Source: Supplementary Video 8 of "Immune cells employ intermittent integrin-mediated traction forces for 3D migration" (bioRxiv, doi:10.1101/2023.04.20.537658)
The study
The authors film human immune cells, mainly the natural killer line NK92 and primary NK cells, inside amniotic membrane tissue and reconstituted collagen gels. They measure speed, directional persistence and the forces cells exert on the matrix, and ask how these relate to movement through a network of fibres and pores.

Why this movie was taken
It is a close-up example of one human NK cell in a 3D collagen gel (1.2 mg/ml; mean pore size reported as about 4.4 µm). The NK cells were expanded ex vivo from donor blood cells for 14 days with IL-2 and irradiated feeder cells; no drug treatment is stated for this movie. Single-panel brightfield, without fluorescent markers; grey levels are optical contrast only, and the caption identifies no organelles. One frame every 15 s, 146 frames; the printed clock (h:mm:ss) runs from 0:00:00 to 0:36:15. Scale bar 10 µm.

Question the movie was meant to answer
How do the shape and position of an NK cell in a collagen gel change over time, and how are the two related?

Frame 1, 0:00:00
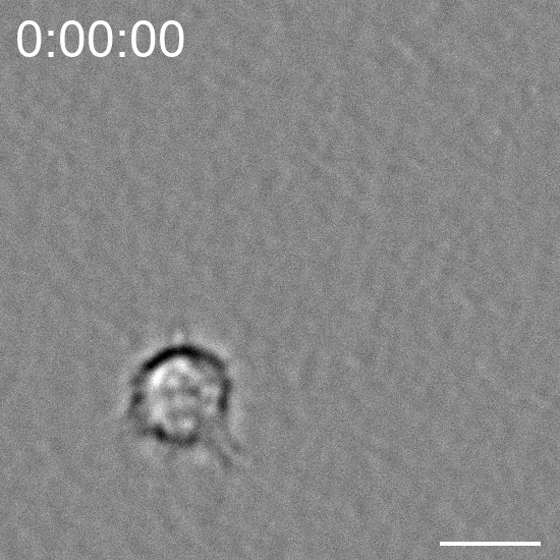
A single human natural killer cell sits in a loose collagen mesh whose pores, about 4.4 µm on average, are less than half the width of its body. NK cells patrol tissue by crawling through such networks. In related lymphocytes, actin polymerisation pushes out the front, myosin II contracts the cortex and rear, and integrins or simple wedging against fibres supply grip. Because little matrix is usually digested, the cell must deform, and the nucleus, its largest stiff part, tends to limit passage. This donor cell, expanded with IL-2 and feeder cells, is probably activated and motile. The movie asks whether changes in its shape accompany, precede or follow its displacement.

At the start the cell is compact, with a nearly round body about 10 µm across, as expected if cortical tension dominates over protrusion. Its granular interior could include nucleus, vesicles and lytic granules, but brightfield cannot tell them apart. The rounding is incomplete: from one lower flank a narrow, faint process reaches a few micrometres into the gel. It could be a new protrusion probing a pore or a trailing uropod still held by fibres; one frame cannot give the direction of travel. The fibres themselves are barely resolved, so matrix pulling cannot yet be judged.

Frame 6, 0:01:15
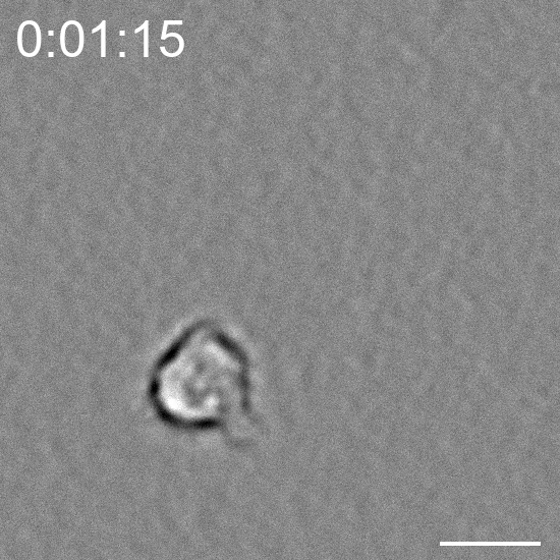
The NK cell breaks its symmetry and starts to shift, extending two competing protrusions in turn. It first withdraws the old process and is almost spherical by 0:30, so that process was short-lived rather than a firmly anchored tail. Within the next 30 s the cell bulges on a flank away from the old process and draws out a blunt apex about 3 µm beyond its former outline. The apex then recedes slightly while a pale, granule-poor lobe grows from the flank where the first process had been.

Local actin assembly probably drives both extensions, although pressure-driven blebbing is possible; the lobe's lack of granules fits a thin, organelle-excluding protrusion. The smooth, rounded margin opposite the apex follows by about 2 µm, suggesting cortical contraction at the rear. Some displacement therefore accompanies elongation, but with two protrusions competing, a lasting direction is not yet settled. The lobe's return to the same flank may mean an accessible pore there, which is a guess.

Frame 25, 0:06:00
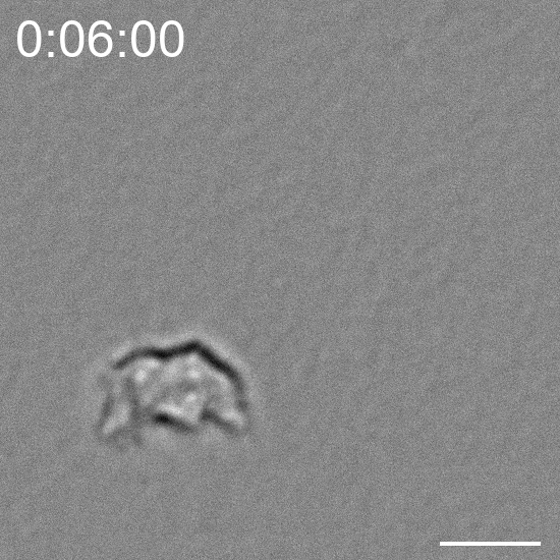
The NK cell probes in several directions without committing to one, so it changes shape a great deal but travels little. By 2:00 it has put a pale lobe about 5 µm long out of the flank opposite the first process, then takes it back by 3:30. By 4:30 a broader fan spreads from the original flank, swings round by 5:15 and shortens. At 6:00 lobes stand on both sides, and the cell spans almost 15 µm, yet its body has drifted only 2 to 3 µm.

Actin-driven protrusions probably compete for the same membrane and actin supply, with none gaining enough grip, or a wide enough pore, to pull the granular body and nucleus through. The fan's inward-curved edge and the cell's angular outline suggest membrane stretched between fibre contacts, though the fibres are not resolved. Elongation alone therefore does not predict displacement here, and the early shift with rear contraction did not become sustained migration.

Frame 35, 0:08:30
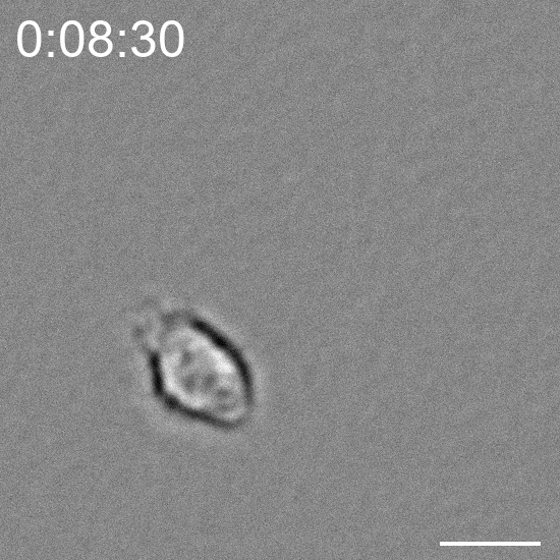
The NK cell gives up its two side lobes and reorganises along a single axis, and its two ends begin to move together. By 6:45 one lobe has thinned to a spike a few micrometres long, as if still held at its tip, and by 7:15 both are nearly absorbed into a compact dome. A pale bulge then grows from the former spike's side, while a faint, ruffled process appears at the opposite end by 7:45 to 8:00.

The bulge does not win: between 8:00 and 8:30 it becomes smooth and granule-filled and pulls back about 2 µm, as the body advances by a similar amount toward the ruffled end. The cell is now an oval about 13 by 8 µm. Actin assembly at the ruffles and myosin-driven contraction at the smooth end would explain this polarity. Net displacement is still only about 3 µm, partly sideways to the new axis, so this may be the start of directed movement or another brief probe.

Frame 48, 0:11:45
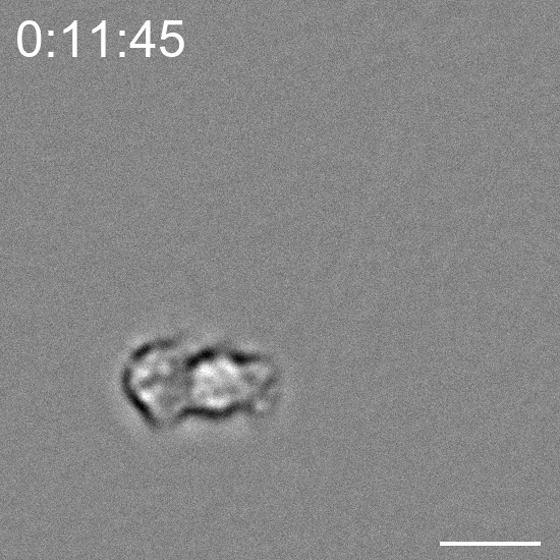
The NK cell reverses its polarity, takes a short step, then extends at both ends, so the axis seen at 8:30 was a brief probe rather than the start of sustained migration. The ruffles are gone by 9:00, and by 9:30 the formerly smooth end draws out a pale taper. Small processes also appear at the other end around 9:45 to 10:00, but the taper's side dominates, forming a granule-poor fan by 10:45 that reaches about 4 µm past the body by 11:15. The granular body follows by about 2.5 µm as its opposite margin rounds and advances, as rear contraction would produce.

The step is then undone. Between 11:15 and 11:45 the fan shortens by roughly 3 µm while a broad lobe advances about 5 µm from the opposite side, where a faint process had just appeared. The cell is now about 15 µm long, and its granular body is narrower and set off from the lobe by a notch. Rapid actin assembly or pressure-driven flow could fill the lobe; the notch could mark fibre confinement or local cortical contraction. Contents lie only 1 to 2 µm from their place at 8:30, probably because neither front holds its traction for long.

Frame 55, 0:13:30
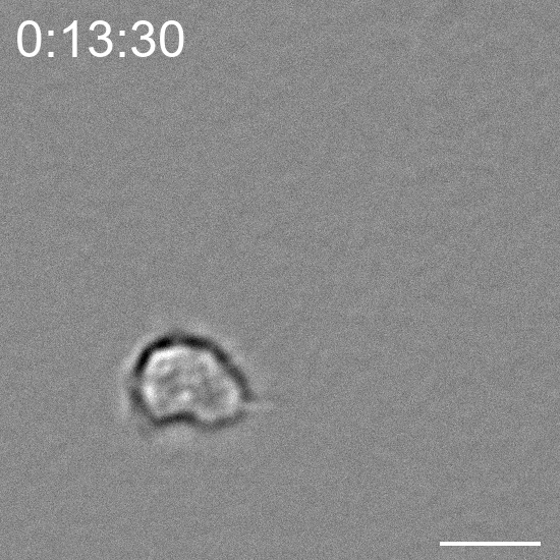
The NK cell turns the broad lobe of 11:45 into its new main body, completing a small step: it extends, moves its contents forward, then pulls in its rear. By 12:00 granular material fills the lobe while the former body shrinks behind the notch, and by 12:30 the notch is nearly smoothed away. This hourglass passage fits squeezing through a narrow pore, with rear contraction probably driving the contents forward, although a contractile cortical ring could look similar.

The step then stalls. A thin, pale process reaches 3 to 4 µm ahead at 12:30 but is largely withdrawn by 13:00, when another extends from the adjoining flank and is almost absorbed by 13:30. The leading margin ends about where it was at 11:45, whereas the rear has advanced 2 to 3 µm and the cell has shortened to about 12 µm. Here displacement came while the cell was extended: the contents moved forward mainly by 12:00, before any clear shortening, and the later shortening drew in the rear without carrying them much further. A fine strand at the rear corner, visible since 13:00, may be a retraction fibre or a tugged collagen fibre.

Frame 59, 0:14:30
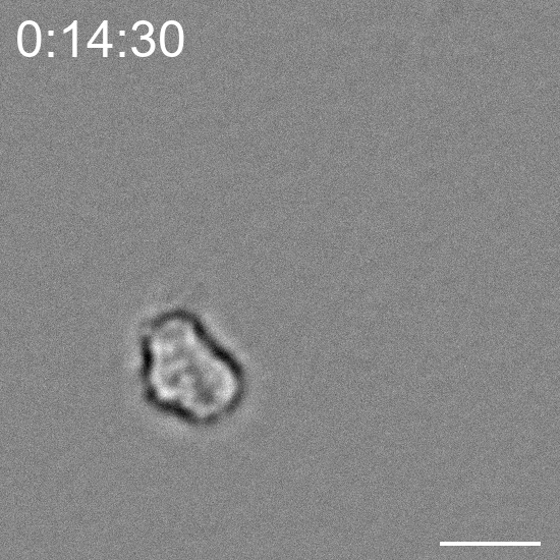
The NK cell ends the stall by opening a new front on its domed flank, roughly crosswise to its last step. The rear strand shortens at 13:45 and is gone by 14:00, leaving a smooth corner. This favours a retraction fibre being released or reabsorbed over a tugged collagen fibre, though a fibre leaving focus is possible.

A faint process appears on the dome at 14:00 and reaches almost 3 µm beyond the outline by 14:15. The cell edge then advances about 2.5 µm into this region by 14:30, and granular material enters the new lobe. As at 11:45, a thin probe precedes the bulk, probably actin-driven exploration of a pore followed by contraction-driven filling. The cell narrows by about 2 µm and is pinched at the lobe's base, consistent with contents being squeezed forward past fibres or a contractile cortex. The opposite end has advanced less than 1 µm, so elongation again leads and most of the body has yet to follow.

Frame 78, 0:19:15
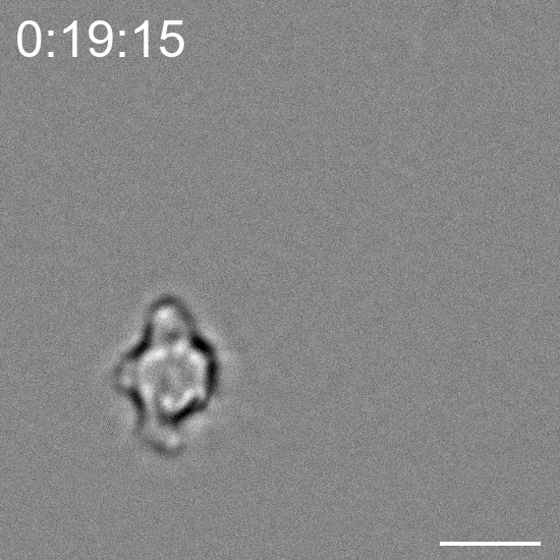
The NK cell abandons the front it opened at 14:30 and returns to multidirectional probing, so that elongation did not lead to a sustained step. At 15:15 the lobe bears a pale tip about 3 µm long, but by 16:00 this is withdrawn and a ruffled fan reaches about 6 µm from the opposite side. The fan collapses by 17:00, and the body then moves some 3 µm away from its site by 18:30, its margin there smooth and rounded, as rear contraction would produce.

Meanwhile the first front regrows into a finger about 7 µm long and 4 µm wide, with a faint fan beside it. Actin assembly, perhaps with pressure-driven flow, could extend the finger through a pore; its return to this site suggests an accessible path, which is a guess. The granular body stays outside, perhaps held by its nucleus. By 19:15 the finger has shortened by nearly 4 µm and a hooked process appears at the opposite end. The cell spans almost 16 µm, yet its body has shifted only about 2 µm net.

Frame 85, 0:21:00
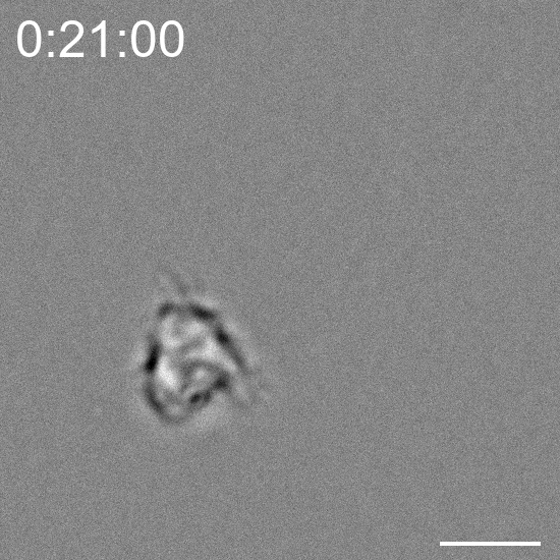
The NK cell briefly steps toward its hooked end, then reverses and moves almost 4 µm toward the finger's side, leaving it about 2 µm from where it began. From 19:15 to 20:00 the finger narrows and retracts by a further 3 µm or so, while the hooked process opens into a faint, ruffled fan reaching about 4 µm past the body, and the contents follow it by 1.5 to 2 µm. This fits competition between fronts, but the fan gains no lasting hold.

By 20:30 the fan has collapsed into a smooth lobe, and a broad, granule-filled front has pushed 2 µm or more into the space the finger had explored. Myosin-driven contraction at the collapsing end probably drives contents forward. This weakens my suggestion that the nucleus kept the body out: the cell may have lacked coordinated rear contraction, or found a wider route. The return happens with little change in overall length, so shape alone does not mark it.

By 21:00 the rear lobe is mostly absorbed and the body is about 11 to 12 µm long. Thin spikes now reach about 3 µm ahead and a pale process spreads from the adjoining flank, so direction is again contested.

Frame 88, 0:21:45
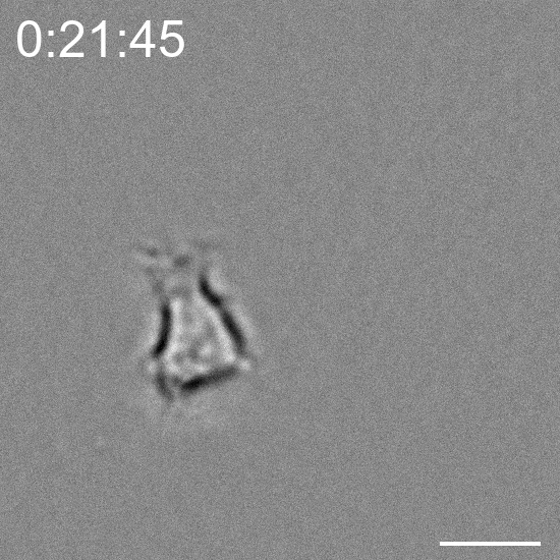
The NK cell settles the contested direction in favour of the end that carried the spikes, and here front and rear move together. At 21:15 a smooth, dome-like lobe about 3 µm high and almost 5 µm wide fills the space the spikes had explored. Its roundness and appearance within 15 s suggest a pressure-driven bleb, although fast actin assembly could look similar. By 21:30 its base has opened into a taper, and by 21:45 this ends in a faint, splayed fan 5 to 6 µm beyond the former margin, which looks more like actin-driven ruffling.

The competing flank process has meanwhile shrunk to a small corner. The rear advances 2 to 3 µm and becomes nearly straight between two small points, as if contracting while held there by fibres or adhesions. The cell now spans about 14 to 15 µm, with its granular body following into a neck about 4 µm wide. Elongation therefore accompanies displacement this time, but whether the step persists is unsettled.

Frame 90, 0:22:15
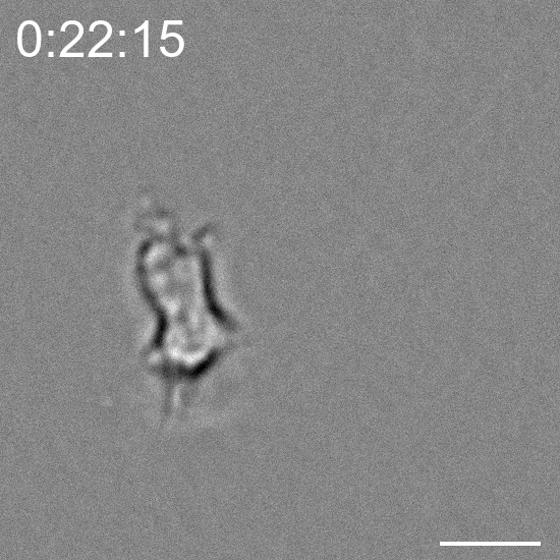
The NK cell sustains the step begun at 21:45, moving granular contents into its new front instead of withdrawing it. By 22:00 a smooth lobe about 5 µm wide has replaced the splayed fan, and by 22:15 it is granule-filled, nearly 7 µm wide and joined to the rear by a waist of about 5 µm. Contraction behind the waist probably drives the contents through, while fresh ruffles extending 4 to 5 µm ahead suggest renewed actin assembly. Fibres could set the waist, but so could a contractile cortex.

The body front advances about 5 µm but the rear only 1 to 1.5 µm, so the cell stretches to about 18 µm including its ruffles. Fine strands trail 4 to 5 µm behind, with their far ends nearly stationary, as expected of retraction fibres still attached to the gel, although aligned collagen is possible. The tapered corners also suggest rear tethering. Elongation and displacement now proceed together, with rear release lagging.

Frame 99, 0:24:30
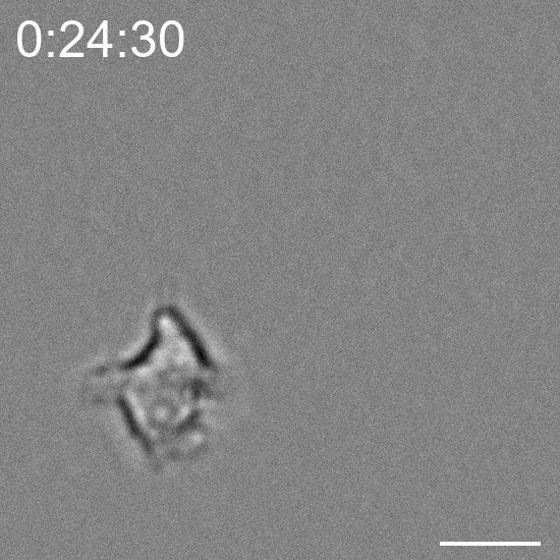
The NK cell first carries its step a little further, then abandons that front and reverses polarity, turning its old rear into the new leading end. At 22:30 a smooth lobe about 5 µm long caps the front and granular contents enter it by 22:45, so filling continues. The lobe shrinks by 23:00, and that end then recedes about 11 µm in all, tapering to a tail by 24:30. Until 23:30 the opposite body margin barely moves, so the cell shortens, while the few strands there become a ruffled comb.

Within the next 15 s granular contents enter that zone, and its edge reaches about 6 µm beyond the old body margin. Contraction at the new tail probably drives contents into a front opened by actin assembly. My reading of the strands as passive retraction fibres now looks incomplete: some were probably active protrusions, or tethers that guided the new front.

The body shifts about 8 µm, its largest move so far, but back along its path, and it does so while shortening. A side fan about 5 µm long at 24:00 is partly withdrawn by 24:30, so direction may again be contested.

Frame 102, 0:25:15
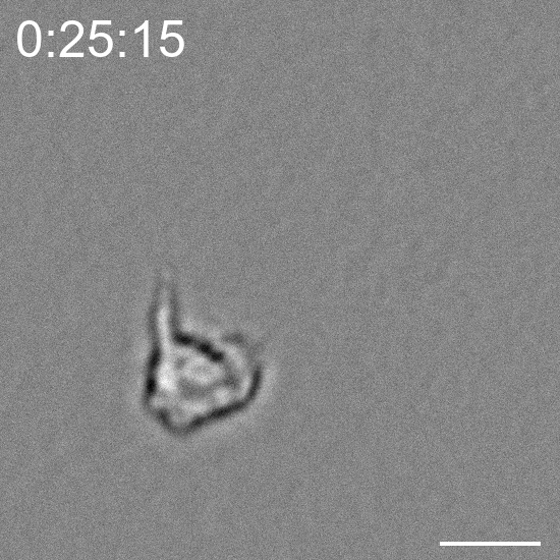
The NK cell gives up the front it opened at 24:30 and turns roughly crosswise, while its supposed tail begins extending again. The old side fan is absorbed by 24:45; by 25:00 a ruffled fan reaches about 5 µm from the opposite flank. By 25:15 a smooth-edged lobe occupies most of that space. The granular body shifts 2 to 3 µm toward it and the far flank follows by about 2 µm, so actin-led exploration followed by contraction-driven filling again fits. The former front recedes about 3 µm and becomes smooth.

From the tail's tip, a faint process appears at 24:45 and becomes a pale finger about 6 µm long and 2 µm wide. Its base recedes about 3 µm while its tip passes the old tip by a similar distance, so tethered stretching alone cannot explain it. My reading of this end as a purely trailing tail now looks incomplete. Actin assembly probably drives it into a narrow pore, but granular contents have not followed.

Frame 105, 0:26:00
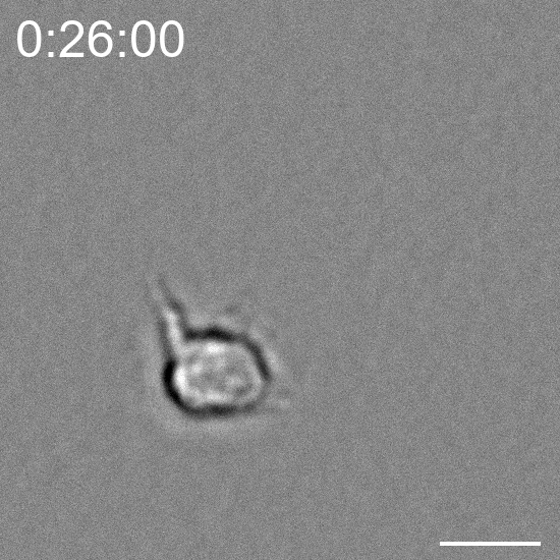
The NK cell completes a small step into the flank lobe it opened at 25:15, then compacts instead of continuing. By 25:30 granular material fills the lobe, and the notch on its margin smooths away by 25:45. The opposite margin becomes rounded and follows by almost 2 µm, while the leading margin gains only about 1 µm, so displacement again accompanies shortening. Myosin-driven cortical contraction would explain both the rear advance and the oval body, now about 10 by 8 µm. Fine processes splay 3 to 4 µm ahead at 25:45 but have mostly faded by 26:00, so this probe, probably actin-driven, has not become a new front.

The pale finger loses its race with the lobe: its thick part shortens to about 3 µm, leaving thin strands beyond. Its base moves with the body while its far end lags, tilting it. It now behaves more like a tethered tail, although renewed probing by the thin tip remains possible.

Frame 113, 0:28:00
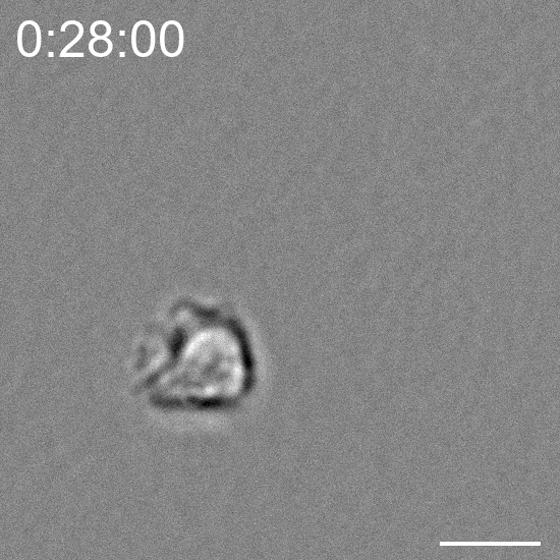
The NK cell reverses again: its former rear becomes the new front, while the pale finger is finally taken in. The finger shortens to a stub about 3 µm long by 26:45 and is gone by 27:00, which supports a released, retracting tail over a renewed probe. As it goes, a thin process reaches 4 to 5 µm from the formerly rounded rear flank and broadens within 15 s into a pale fan. Its speed and granule-poor look suggest actin assembly, and the tail's collapse may have freed membrane and actin for it.

By 27:45 granular contents taper into the fan's base, making the body wedge-shaped. The old front becomes smooth and recedes about 2 µm, as rear contraction would produce. The fan gains no further reach, however, and by 28:00 a faint loop stands beside the filled taper, perhaps divided by a fibre. Ruffles also persist 2 to 3 µm out on the finger's former side. The body first creeps about 1 µm toward its old front, then back, and ends only about 1 µm from where it was at 26:00, between these two fronts, so direction remains contested.

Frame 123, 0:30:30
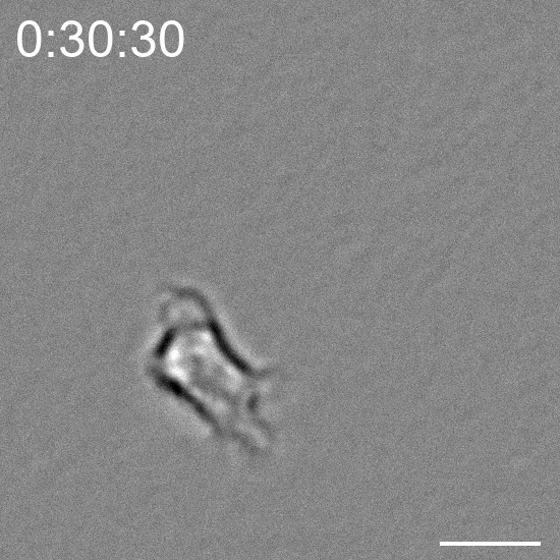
The NK cell settles the contest of 28:00 in favour of the finger's former side, then reverses that choice by opening a front from its new rear. By 28:30 the loop beside the taper is gone, and by 28:45 the ruffles have become a smooth lobe almost 5 µm tall. Granular contents enter its base by 29:15, making the cell pear-shaped with a rounded rear, as expected if contraction pushes contents toward the lobe. The rear follows: its margin and the contents both shift between 2.5 and 3 µm.

The step does not last. At 29:30 two parallel spikes about 4 µm long leave the rear flank, by 29:45 this part opens into a boxy, pale protrusion, and by 30:30 forked processes reach about 6 µm or more beyond the former margin, probably through actin assembly around fibres. Contents shift 2 to 3 µm into this front and partly leave the lobe, now a pale cap divided from the body by a sharp edge. That edge could be contracted cortex or a confining fibre. The cell spans about 18 µm, yet its body has shifted only about 1 µm net: a step and its reversal cancel, and elongation driven by opposing fronts again gives little displacement.

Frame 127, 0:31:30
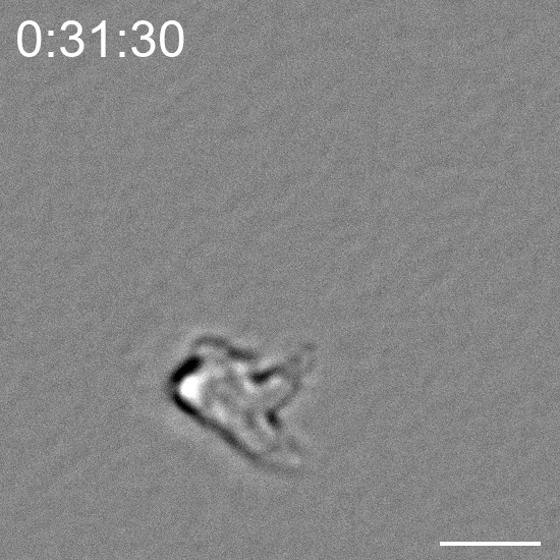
The NK cell resolves the opposing-front contest of 0:30:30 by drawing in its pale cap and moving toward the forked end. The cap shrinks steadily to a thin crescent while the smooth rear corner advances about 2.5 µm, and granular contents shift roughly 3 µm toward the fork. Myosin-driven contraction at the rear probably pushes them; loss of the competing front may let traction act in one direction. Overall span falls to about 15 µm, so displacement again accompanies shortening.

Ahead, the fork becomes two separate fronts. The lower process rounds up by 0:30:45, then splays and tapers; the upper begins as faint strands at 0:31:00 and widens into a fan by 0:31:30. Each now reaches almost 4 µm beyond its earlier tip, probably through actin assembly. The deep notch between them advances more slowly, as if the cell straddled a fibre, though none is resolved and locally lagging protrusion could look similar. Rear and front now cooperate, but the choice between arms is open.

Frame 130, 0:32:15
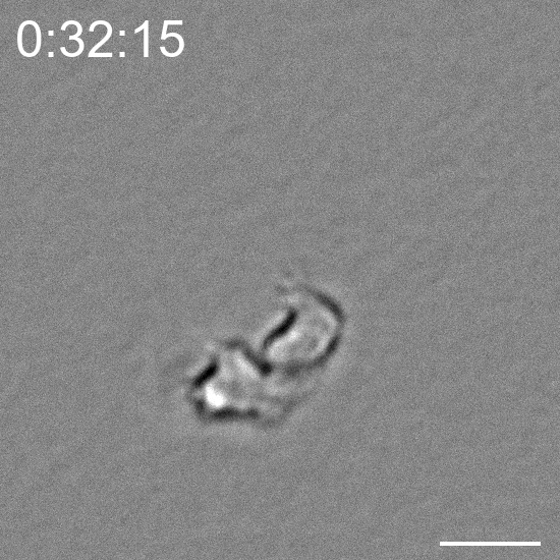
The NK cell chooses the upper of its two arms and begins moving its body toward it. By 0:31:45 the lower arm is shortening and the notch between the arms has filled out to a nearly straight edge, so I have no support for a fibre there. The upper arm splays into faint ruffles, then becomes a smooth-edged lobe by 0:32:00. By 0:32:15 this is about 6 µm wide, reaches roughly 5 µm beyond the former tip and shows some internal texture, suggesting that contents are entering. Actin assembly probably opened the path, with rear contraction helping to fill it.

A second notch, on the upper flank at the lobe's base, stays within 1 µm from 0:31:45 while cell edges move around it, as if caught on a fibre, although locally contracted cortex is possible. The rear advances about 2 µm and becomes angular, but the bulky body remains behind a waist of about 5 µm. The cell stretches to nearly 18 µm: elongation and displacement coincide, with the rear lagging.

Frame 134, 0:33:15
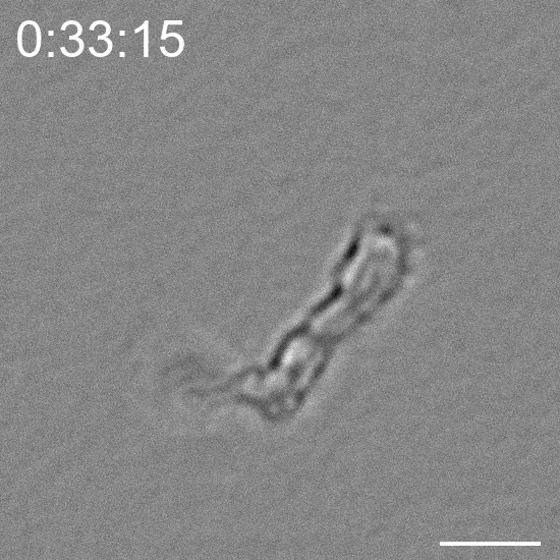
The NK cell commits to the upper arm and makes a fast, sustained step, moving its granular contents through the waist while the old body becomes the tail. By 0:32:30 the lobe has lengthened and the lower arm is shrinking. A spike of about 4 µm on the lobe's flank is gone by 0:32:45, when the ruffled front has swung toward its side. At 0:33:00 a pale cap leads the contents by several micrometres, and by 0:33:15 it holds texture too. Actin assembly probably opens this path, with contraction behind the waist filling it.

The front gains about 9 µm and the bulky rear about 5 µm, so elongation and displacement rise together. The body is now about 23 µm long and 5 µm wide, near the mean pore size. The notch stays within about 1.5 µm as contents pass it, strengthening the case for a fibre, though an anchored contractile ring remains possible. Faint strands stay behind the tail, probably retraction fibres or pulled collagen.

